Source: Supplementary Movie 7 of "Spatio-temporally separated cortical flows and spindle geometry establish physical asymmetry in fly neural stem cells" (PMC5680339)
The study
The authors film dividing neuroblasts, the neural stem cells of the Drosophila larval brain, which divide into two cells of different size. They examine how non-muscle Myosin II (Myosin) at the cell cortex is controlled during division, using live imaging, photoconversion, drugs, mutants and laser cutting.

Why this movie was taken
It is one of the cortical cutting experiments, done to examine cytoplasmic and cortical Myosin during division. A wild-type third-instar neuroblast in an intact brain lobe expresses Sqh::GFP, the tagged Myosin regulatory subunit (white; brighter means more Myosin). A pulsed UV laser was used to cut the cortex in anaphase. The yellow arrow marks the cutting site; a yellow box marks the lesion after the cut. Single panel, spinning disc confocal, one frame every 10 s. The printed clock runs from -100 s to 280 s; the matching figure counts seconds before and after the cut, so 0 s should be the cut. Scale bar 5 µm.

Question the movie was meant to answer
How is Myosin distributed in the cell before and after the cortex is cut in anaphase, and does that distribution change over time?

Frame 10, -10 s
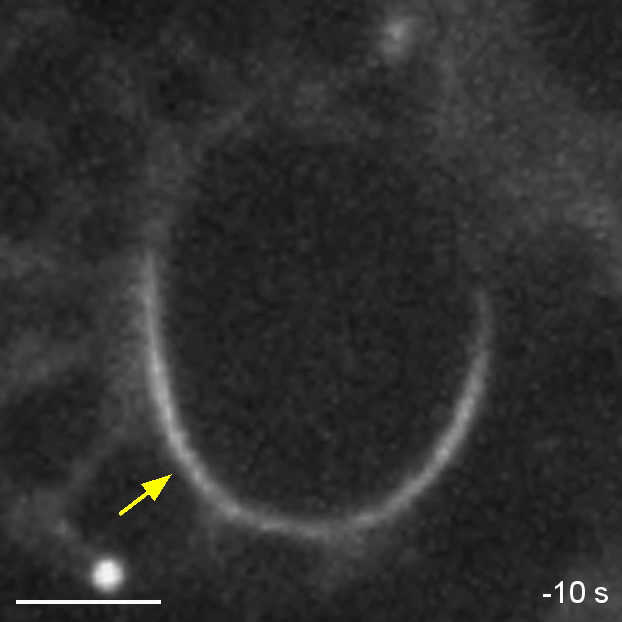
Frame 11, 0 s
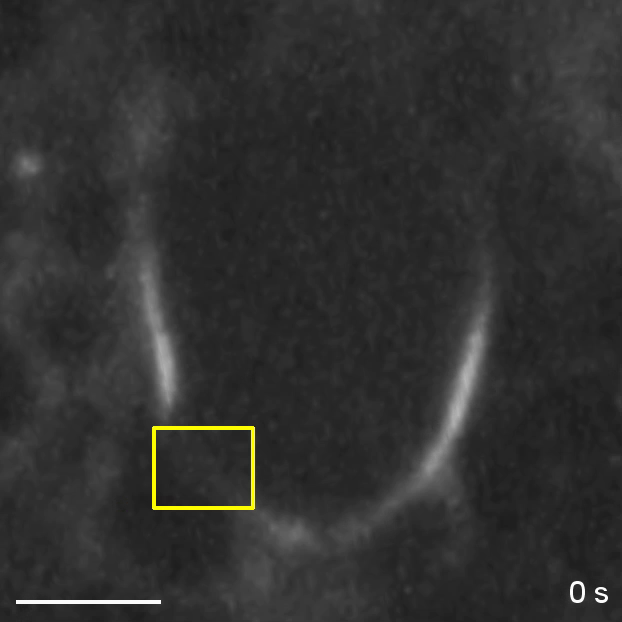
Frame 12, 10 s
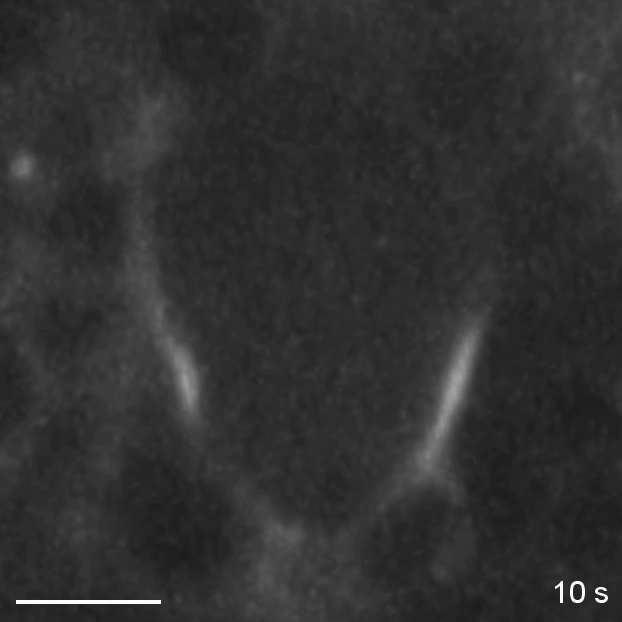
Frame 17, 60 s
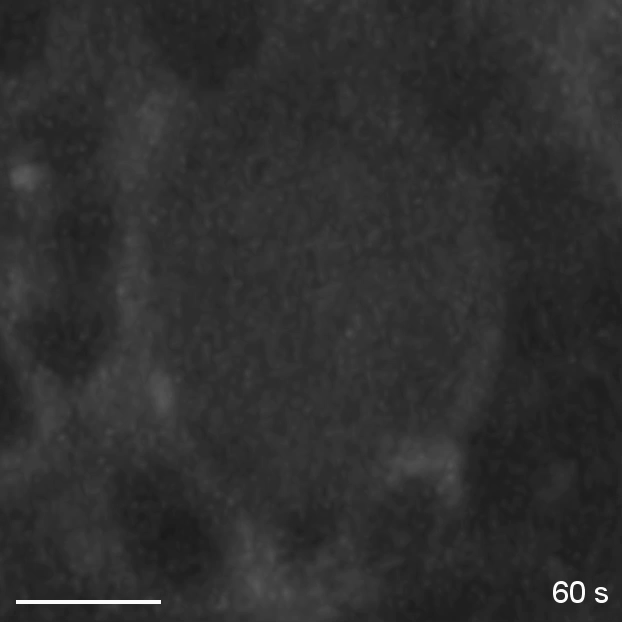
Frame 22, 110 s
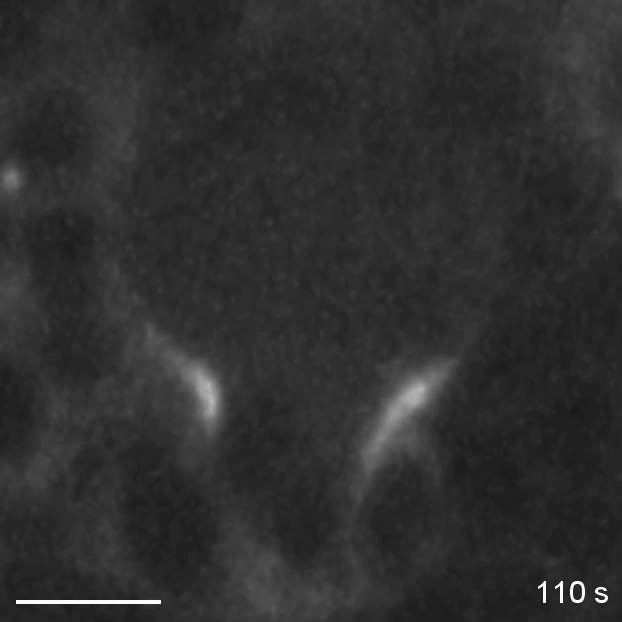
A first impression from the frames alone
A local cortical cut is followed by a cell-wide, reversible transfer of Myosin from cortex to cytoplasm. Seen: after one local lesion, Sqh::GFP on both flanks shrinks and dims by 10 s and is almost gone by 30 s, while the cytoplasm brightens evenly. By 70-110 s the flanks refill and the cytoplasm dims, and the cell then furrows. Known: wounded embryos usually gather Myosin at the wound rather than clearing it from the whole cortex. Inference: the cut triggers a short global signal (calcium entry, loss of Rho activation, loss of cortical tension or actin disassembly) that moves Myosin to the cytoplasm without ending the mitotic programme. The background asks about the distribution but does not predict a full collapse and rescue. The plane shift at the cut limits before/after comparison, but the opposite trends occur within the post-cut frames.

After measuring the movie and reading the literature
Cutting the cell edge briefly frees Myosin
After a laser nick at one spot, a dividing fly neural stem cell loses Myosin from its visible edge within about 30 s while its interior brightens, and from about 70 s Myosin returns where the cell is pinching; the authors report this themselves.

The tests that would show why Myosin leaves the cortex (calcium, actin or Rho imaging, sham cuts, z-stacks) cannot be run on these movies. What follows concerns what is seen, in two cut cells.

In anaphase a fly neuroblast carries most of its Myosin on the lateral and basal cortex. In Movie 7, after one local cut, the flank peaks fall between 0 and 30 s from 161 (cut side) and 166 (opposite side) to 74 and 76, while the cytoplasm rises from 39 to 52. By 110 s both flanks are near 160 and the cytoplasm is at 46. The cell-region mean stays within 5%, as redistribution predicts in one plane. Recovery is partial: about half of the cortical excess returns, in a narrower band.

The plane or field changes at the cut, so comparison must start at 0 s. After that two outside regions stay correlated, a third drifts, sharpness does not fall in step and outside brightness does not rise. The cytoplasm does not brighten evenly at first: the basal half leads and the apical half catches up by 30 s, consistent with Myosin leaving the basal cortex and spreading (inference, one cell).

Movie 8, a cell without a spindle, is cut twice. After the first cut a gap opens but the opposite flank stays at 156-168 for 40 s. After the second it falls from 163 to 94 in 40 s, while the neighbouring neuroblast's cortex falls only from 126 to 109. The cytoplasmic rise is weak here, 58 to 62, and some general dimming is present. The flank then recovers, across a plane change. So the event follows 2 of 3 cuts, in 2 of 2 cells.

The paper reports it. The text says Myosin falls into the cytoplasm within about 40 s and returns. Figure 6 shows this, apparently with this very cell. Supplementary Figure 6a plots opposite cortical and cytoplasmic curves for a metaphase cut, and 6b shows that 6 of 28 untreated metaphase cells never recover. Supplementary Figure 3k also uses cuts, for another question. The authors used the cut to ask where Myosin returns; I found no test of why it leaves.

A global signal is therefore plausible but untested. The nearest mechanism is calcium-mediated actin reset in mammalian cells (PMC5140269); wounded dividing Dictyostelium lose Myosin II at the wound, calcium-dependently (PMC8156316). I put calcium at about 50% and mechanical release at 30%. The finding is real but already the authors' own; the only remainder is the ineffective first cut of one cell.

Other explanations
1. Mechanical release: the cut drops cortical tension and Myosin detaches. About 30%. For: release begins within 10 s; basal cytoplasm brightens first, though that is simply where Myosin was. Against: Movie 8's first cut opened a gap without collapse of the opposite flank for 40 s (1 cut), but that cut may have been superficial.
2. Direct laser or heat damage across the cell. About 10%. For: no sham cut is shown. Against: recovery and furrowing in both movies, and a neighbour that keeps its cortex in Movie 8. Undetermined other causes: about 10%.
3. Focus, plane, gain or bleaching as the main cause of the observation itself (separate from the causes above): about 5%. For: plane changes at the cut in Movie 7 and between 40 and 50 s in Movie 8; left-strip drift in Movie 7; neighbour dimming of 7-13% in Movie 8. Against: the loss in Movie 7 follows its plane change, the loss in Movie 8 precedes its own; bleaching cannot return.
4. Same molecules returning versus another pool: undecided, as cut cells were not photoconverted.

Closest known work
Nearest: PMC5680339 (source, opened by passages and figures): same cells, cut, loss, cytoplasmic rise and return. What is left is only the untested cause and Movie 8's first cut.
PMC5140269 (opened by passages): calcium-mediated actin reset. Same: a local laser wound gives rapid, transient loss of cortical actin, reversed within minutes. Differs: mammalian cells, actin not Myosin, actin moves to the endoplasmic reticulum, INF2-dependent.
PMC8156316 (opened by passages): dividing Dictyostelium, furrow wound, transient Myosin II disappearance needing calcium influx. Differs: described at the wound site, where actin accumulates; I saw no whole-cortex loss in the passages read.
PMC7401816 (not opened, abstract opening only): dynein removes polar Myosin in unwounded worm embryos.

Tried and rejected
Display gain, bleaching and post-cut defocus as main causes. Movies 1 and 4 as uncut controls: only photoconverted Myosin visible, cannot test it. Before/after-cut comparison in Movie 7: rejected because of the plane change. Earlier return on the cut side (98 against 79 at 70 s) as a wound effect: not pursued, one cell and overlapping neighbour signal. In-plane mass balance in Movie 8 was run: cell mean falls 3% while the cytoplasm rises only slightly, so it neither proves nor refutes conservation. Searches for a neuroblast wound or calcium study found none, a limited search.

